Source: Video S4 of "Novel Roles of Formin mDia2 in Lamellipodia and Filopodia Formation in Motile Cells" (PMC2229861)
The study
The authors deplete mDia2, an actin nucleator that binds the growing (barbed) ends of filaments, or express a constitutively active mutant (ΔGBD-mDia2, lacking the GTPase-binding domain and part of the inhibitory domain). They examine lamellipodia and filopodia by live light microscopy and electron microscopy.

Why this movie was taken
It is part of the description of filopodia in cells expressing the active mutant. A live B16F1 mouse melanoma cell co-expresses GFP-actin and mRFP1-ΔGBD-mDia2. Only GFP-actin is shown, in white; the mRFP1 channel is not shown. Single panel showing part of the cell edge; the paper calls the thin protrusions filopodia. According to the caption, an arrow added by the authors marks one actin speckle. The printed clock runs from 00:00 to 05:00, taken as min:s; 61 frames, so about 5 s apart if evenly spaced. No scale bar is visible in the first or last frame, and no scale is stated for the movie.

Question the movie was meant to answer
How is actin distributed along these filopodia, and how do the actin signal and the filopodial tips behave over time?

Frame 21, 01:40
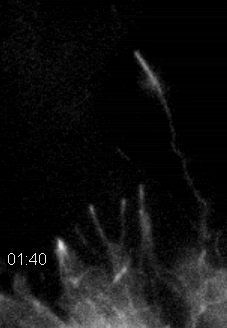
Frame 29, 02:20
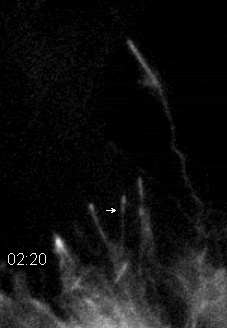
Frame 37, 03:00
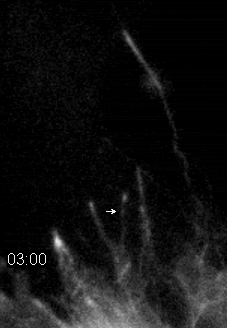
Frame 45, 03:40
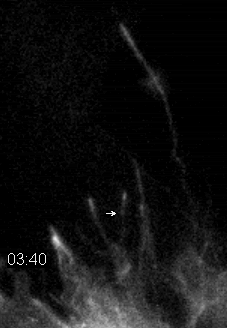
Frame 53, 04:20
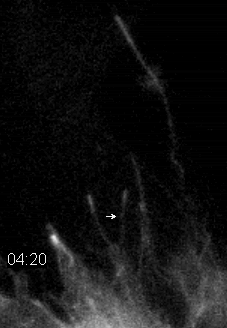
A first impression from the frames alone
The actin signal drops near a fixed point: dense ahead of the swelling, thin and fading behind it. Seen: at 00:00 the dense segment extends some way behind the halo. Later the part behind thins while the part ahead stays dense along much of its length, so the fall in signal comes to lie close to the swelling and does not travel back with any flow. The basal shaft almost vanishes while the tip keeps growing until about 04:40. Inference: the swelling may act as a secondary root, where filaments end, are severed or lose bundling, or where the bundle is anchored so that it needs no continuous link to the cell body. Monomers would still have to reach the tip along the shaft. Bleaching alone should not dim only the older side, unless freshly added unbleached actin explains the difference; that alternative is real.

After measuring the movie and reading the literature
Actin-rich tip moves on, leaving a fixed swelling
In the one long filopodium examined, the main part of the thick actin bundle moves forward with the growing tip and passes a stationary swelling, so most of the apparent fixed drop in actin comes from the swelling's own signal, although a weak drop there cannot be ruled out.

Tests that could not be run come first: no bleaching control, focus series, membrane marker or second GFP-actin movie is available, so mechanism is untested. One test came out partly against my reading: simulation shows that halo leakage alone does not easily explain a weak residual contrast at the swelling.

Filopodia driven by active mDia2 are club-shaped, with a thick actin bundle at the growing end on a thin stalk. The question was whether, in the longest filopodium of Video S4, the bundle instead ends at a fixed swelling acting as a second root.

The raw impression is real in this one filopodium. The swelling stays put, the tip grows out of it at about 2 um/min, and from frame 29 the raw signal falls just behind the swelling. The shaft behind thins mainly in the first 30-35 frames.

The swelling's broad signal adds to any profile taken along the shaft. After splitting each cross-section into narrow bundle and halo, the midpoint of the bundle's rear moved from y=106 to y=48. It passed the swelling at y=80 between frames 22 and 28 and stayed 3.3-4.7 um behind the tip. Contrast across the swelling peaked at 2.1-2.3 and fell to 1.1-1.5. A simulated bundle end pinned at the swelling gave a midpoint at y=85-92 and a contrast of 2.2-2.5, so that form of the claim does not fit.

A weaker form is not excluded. A simulated club alone gave a contrast of 1.03-1.17, and a club with a weak fixed plateau gave 1.45-1.64; the late data lie between. The low-threshold edge also lingers near the swelling, depending on ridge width. A smooth taper gives about 1.25, so this is no evidence for a root.

In Video S3, which lacks labelled actin, 1 of 4 usable advancing clubs kept a steady length, 2 did so roughly, and 1 lengthened while meeting a neighbour.

The main behaviour is the authors' own account: thick termini move forward at nearly constant length, which they ascribe to treadmilling, with rapid loss from unprotected pointed ends. Their electron micrographs show filaments lost along a taper, and Fig 6F shows this filopodium with mDia2 at its tip. The nearest outside paper opened, PMC9068697, describes distal fascin-linked and proximal cofilin-decorated actin in neuronal filopodia. What is left is a stationary swelling of unknown nature with a weak contrast across it, in one filopodium.

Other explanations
1. Main bundle end, root, severing point or anchor at the swelling (about 4%). For: raw edge parks there. Against: rear midpoint passes it; pinned-end simulation does not match.
2. Travelling club plus a weak fixed drop, where a minority of filaments end at the swelling (about 12%). For: late ratio 1.14-1.48 and the lingering 1.5x edge lie between the club-only and weak-plateau simulations. Against: a smooth taper gives about 1.25, and the position depends on ridge width. Unresolved.
3. Bleaching of older actin with fresh unbleached actin at the tip. It would make a gradient that follows the tip, so it may contribute to the apparent club; not tested, because the display was probably rescaled.
4. Focus or tilt as the main cause (about 4%). No z-stack. The narrow ridge stays visible through and behind the swelling; the fading base may be focus or sideways movement.
5. Black-level clipping: 28-51% of pixels are zero in sampled frames, so faint shaft is underestimated; the ridge behind the swelling is still measurable at about 20 to the end.

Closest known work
PMC2229861 (source, opened): nearest. Same filopodium and same account of a travelling club with a thin stalk. Left over: the stationary swelling and a weak, unresolved contrast across it.
PMC9068697 (opened, passages): nearest outside paper. Neuronal growth-cone filopodia have fascin-linked actin distally and cofilin-decorated actin proximally, with graded or clear transitions linked to bending and breaking. Different cells, no active mDia2; no swelling in the passages read.
PMC10047565 (opened, passages): capping-protein-deficient B16-F1 cells with many filopodia; no fixed actin drop in the passages read.
Not opened, abstracts only: PMC2910478 (actin-binding proteins differ between distal and proximal filopodium); PMC10949937 (fascin bundling slows cofilin disassembly); PMC6689027 (filopodia adhesion); PMC5651867 (multi-cycle filopodia extension).

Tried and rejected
Raw core profile: shows a parked edge but includes the halo. Simple shoulder subtraction and step-versus-exponential fits: step preferred at frames 29-35, no clear preference by 55-61 (AIC 161.4 versus 161.1); centres at y=70, 48, 47, 43, not 80. Initial claim that the residual is leaked halo: weakened, because a club-only simulation gave only 1.03-1.17. Automatic row trace jumped to a neighbour and automatic tip detection failed; both replaced. Neighbouring filopodium: by eye, a nearly stationary bright node with dimmer actin ahead, so the polarity is not general (not quantified). S3 tracking of 24 red or dark spots: many were cell-body debris, crossed or merged, so only 4 were used, chosen after seeing the tracks.

